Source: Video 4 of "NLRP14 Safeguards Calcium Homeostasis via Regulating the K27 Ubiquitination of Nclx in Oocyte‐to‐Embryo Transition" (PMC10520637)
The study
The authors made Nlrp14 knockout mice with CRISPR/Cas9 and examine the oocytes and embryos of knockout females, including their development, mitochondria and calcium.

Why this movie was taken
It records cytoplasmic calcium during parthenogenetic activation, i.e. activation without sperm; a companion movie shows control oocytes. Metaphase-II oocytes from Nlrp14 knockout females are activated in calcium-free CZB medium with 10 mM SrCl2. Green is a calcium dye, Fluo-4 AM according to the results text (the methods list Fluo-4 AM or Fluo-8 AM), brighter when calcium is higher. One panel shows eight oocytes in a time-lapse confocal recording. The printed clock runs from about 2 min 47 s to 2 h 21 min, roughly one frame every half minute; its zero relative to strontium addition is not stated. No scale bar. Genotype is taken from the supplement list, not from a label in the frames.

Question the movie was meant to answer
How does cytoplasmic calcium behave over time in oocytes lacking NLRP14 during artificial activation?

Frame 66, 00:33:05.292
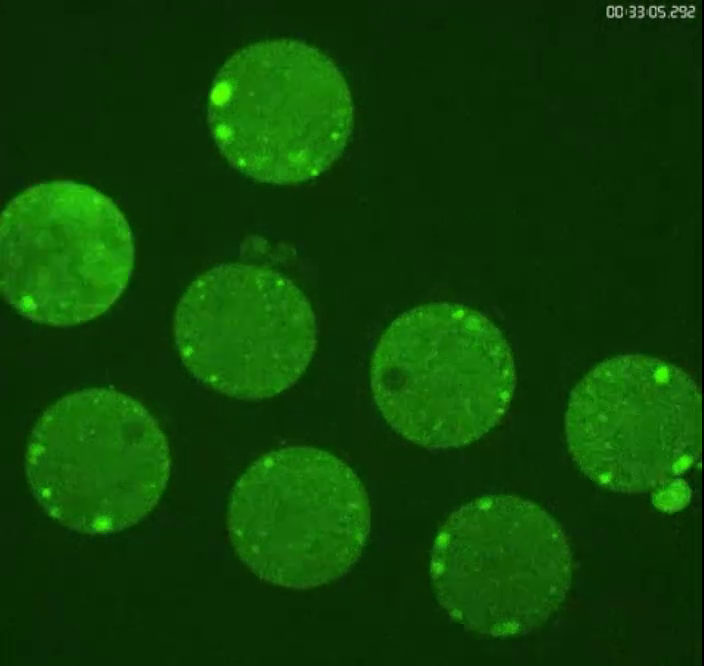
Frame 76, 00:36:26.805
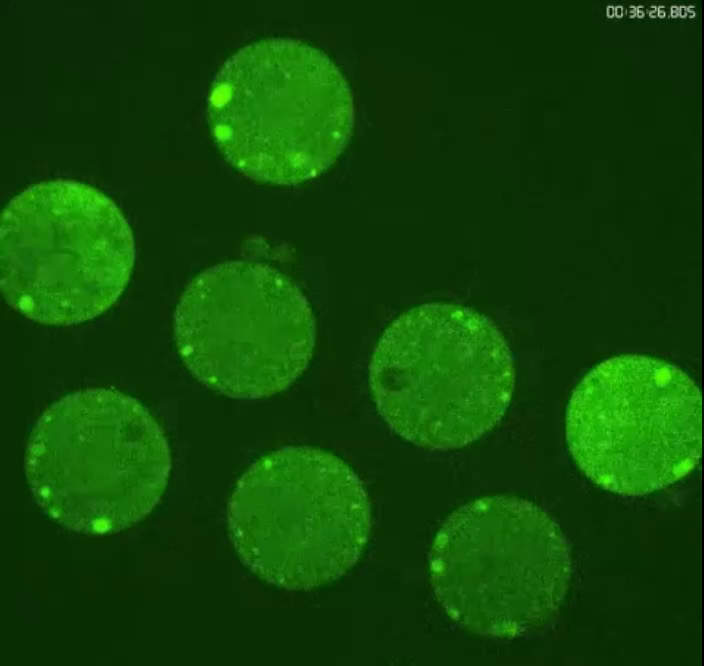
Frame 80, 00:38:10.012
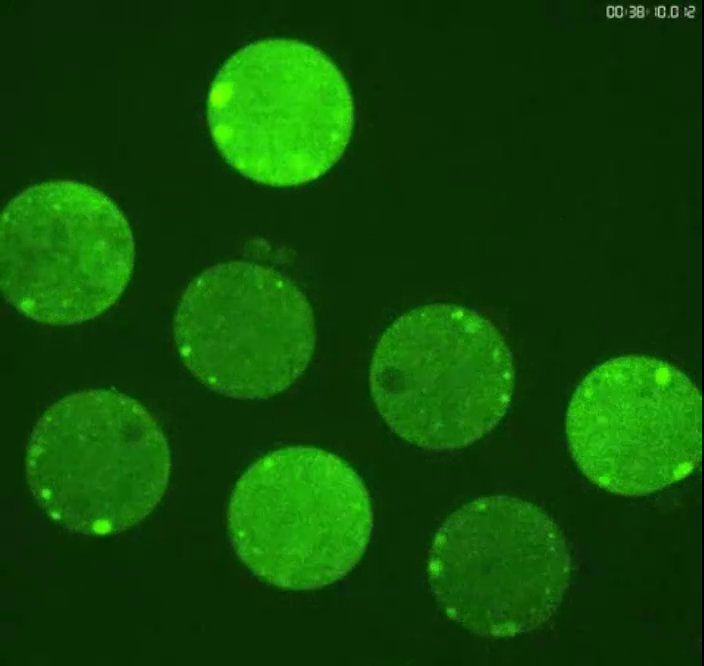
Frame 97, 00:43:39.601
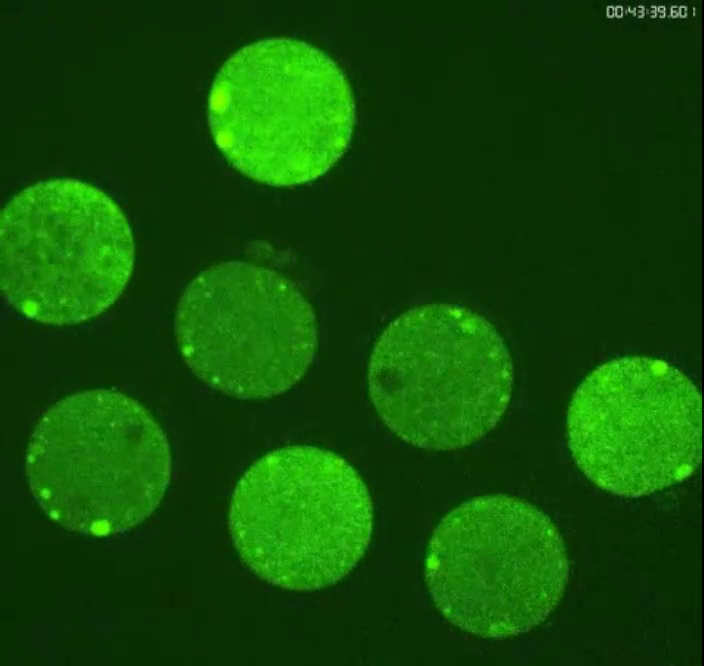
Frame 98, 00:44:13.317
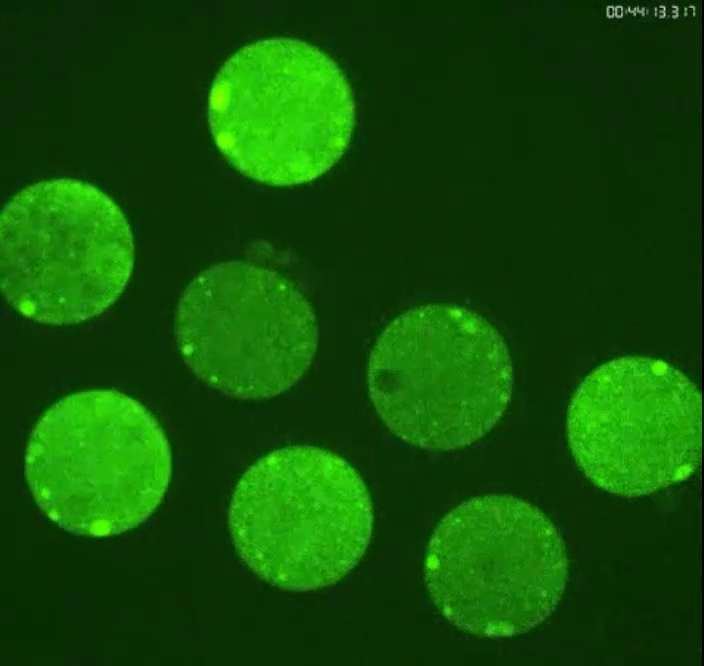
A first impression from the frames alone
First rises come late and stay up as plateaus, and the signal never returns to its original resting level. Seen: no egg is in a cell-wide rise at 30:48. First rises run from 33:05 to after 48:41, and most stay raised for ten minutes or more where followed. Later spikes return only to a raised baseline. Per the notes, control eggs on the matching clock start earlier and end complete rises in about one to three and a half minutes. Inference: release can be triggered without NLRP14, but reaching threshold and restoring rest are slower, through weaker SERCA or plasma-membrane pumping, less ATP or more strontium retention. Sustained first rises also occur in some normal eggs in strontium, and continuing dye hydrolysis or strontium binding could lift the baseline.

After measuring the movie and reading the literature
Late, lasting calcium rise in eggs lacking NLRP14
In one movie, all eight mouse eggs without NLRP14 answered strontium late with a calcium-dye jump that did not reset, while six control eggs spiked on a baseline raised only slightly, a contrast the source paper already reports and plots.

When a mouse egg is put in strontium it normally fires repeated calcium spikes. Two limits come first. Neither the knockout movie nor its control shows 19 to 31 minutes, so first rises in controls cannot be timed or measured. And film is missing from 48:41 to 60:18, so no first rise in the knockout can be followed to a clear end.

Within those limits the contrast is real. None of 8 knockout eggs is in a rise in filmed frames up to 30:48, whereas 4 of 6 controls are at 30:50. The knockout eggs then jump one by one. Between 60 and 142 minutes their lowest level is 1.61 to 2.47 times their own early level in 8 of 8 eggs; in controls it is 0.93 to 1.23. The clocks match within about two seconds, so I infer one interleaved session.

Several measurements go against the reader's wording. Four of 6 controls also fail to return fully to their early level in that window, so 'never returns' is a matter of size. Half of the knockout eggs sit lower after the missing film, as if a finite rise had ended on a raised baseline. All 8 knockout eggs give a later spike; the 4 fully filmed ones fall halfway in 3.9 to 5.6 minutes, but egg 0 stays high for at least 8. In a second control movie, baselines end 3.9 to 8.4 times their start and first rises last up to 15.7 minutes. Uhrf1 mutants hold plateaus of up to 82 minutes that end.

The cause is untested. Weak mitochondrial support is my best inference: NCLX and mitochondrial calcium transients are lost in the knockout, and blocking mitochondrial ATP production is reported to give sustained calcium rises. The main rival is the ordinary response of poorer eggs, because long and sustained rises are published in non-mutant eggs in strontium. Dye loading may explain the slow ramp, not the sudden unsynchronised steps. There is one dish per genotype, so eggs are not independent replicates.

None of this is new. The paper states that knockout eggs keep high calcium without oscillations, and Figure 4G plots a late step, a raised level and a second hump. Figure S5 places the fault in the cytoplasm; Figure S7 shows NCLX inhibitor deaths but no calcium trace. What is left is a small correction for these eight eggs: rare spikes on a raised baseline, not a complete absence of spikes.

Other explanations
1. Ordinary strontium response of poorer or aged eggs, or dish effect, about 30%. FOR: PMC7846092 reports initial rises up to 1 h and sustained rises in non-mutant mouse eggs; V9 controls have first rises up to 15.7 min; only one dish per genotype here, so eggs are not independent replicates. AGAINST: no overlap of baseline ratios between 8 KO and 6 control eggs on a matching clock. 2. Dye loading, de-esterification or strontium binding, about 15% as whole cause, likely for the slow ramp. FOR: ramp precedes any rise; V9 control baselines climb 3.9-8.4 fold; non-ratiometric dye. AGAINST: the filmed steps take a few frames at a different time in each egg with steady background; V3 controls are nearly flat at 15-19 min in 5 of 6. 3. Focus or display scaling, about 5%: neighbours do not jump together, but gamma and scaling are unknown, so ratios are of grey levels, not calcium.

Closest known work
Nearest: PMC10520637 (opened), the source: same experiment and the same result plotted in Fig 4G; nothing of substance is left as new beyond per-egg counts and the note that KO eggs still spike occasionally. PMC7846092 (opened in passages): non-mutant mouse eggs in strontium show long first rises and some sustained rises; no Nlrp14 mutant, injected dextran dye. PMC10754276 (opened in passages): states that mitochondrial ATP inhibitors cause sustained calcium increases; no mutant. Abstract only: PMC7770107 (NCLX or MICU knockdown and mitochondrial calcium in oocytes; not strontium), PMC13212597 (Nlrp14-deficient model, UHRF1 location; calcium not mentioned in the part seen).

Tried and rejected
Repeated frames removed by clock change. Jumps at frames 63, 116, 167, 207, 252 are cuts; traces broken there. Saturation negligible. Shared flicker or focus: eggs step at different times. My earlier comparison of control minima with their 30:50 level was unfair, since 4 of 6 were mid-spike then; replaced by the 15-19 min reference, which weakened the 'never returns' claim. Automatic half-fall times that cross cuts (12-88 min) not used as durations. A check gave no output; a check only checked the sandbox. Searches for other maternal mutants with sustained strontium rises found none closer.

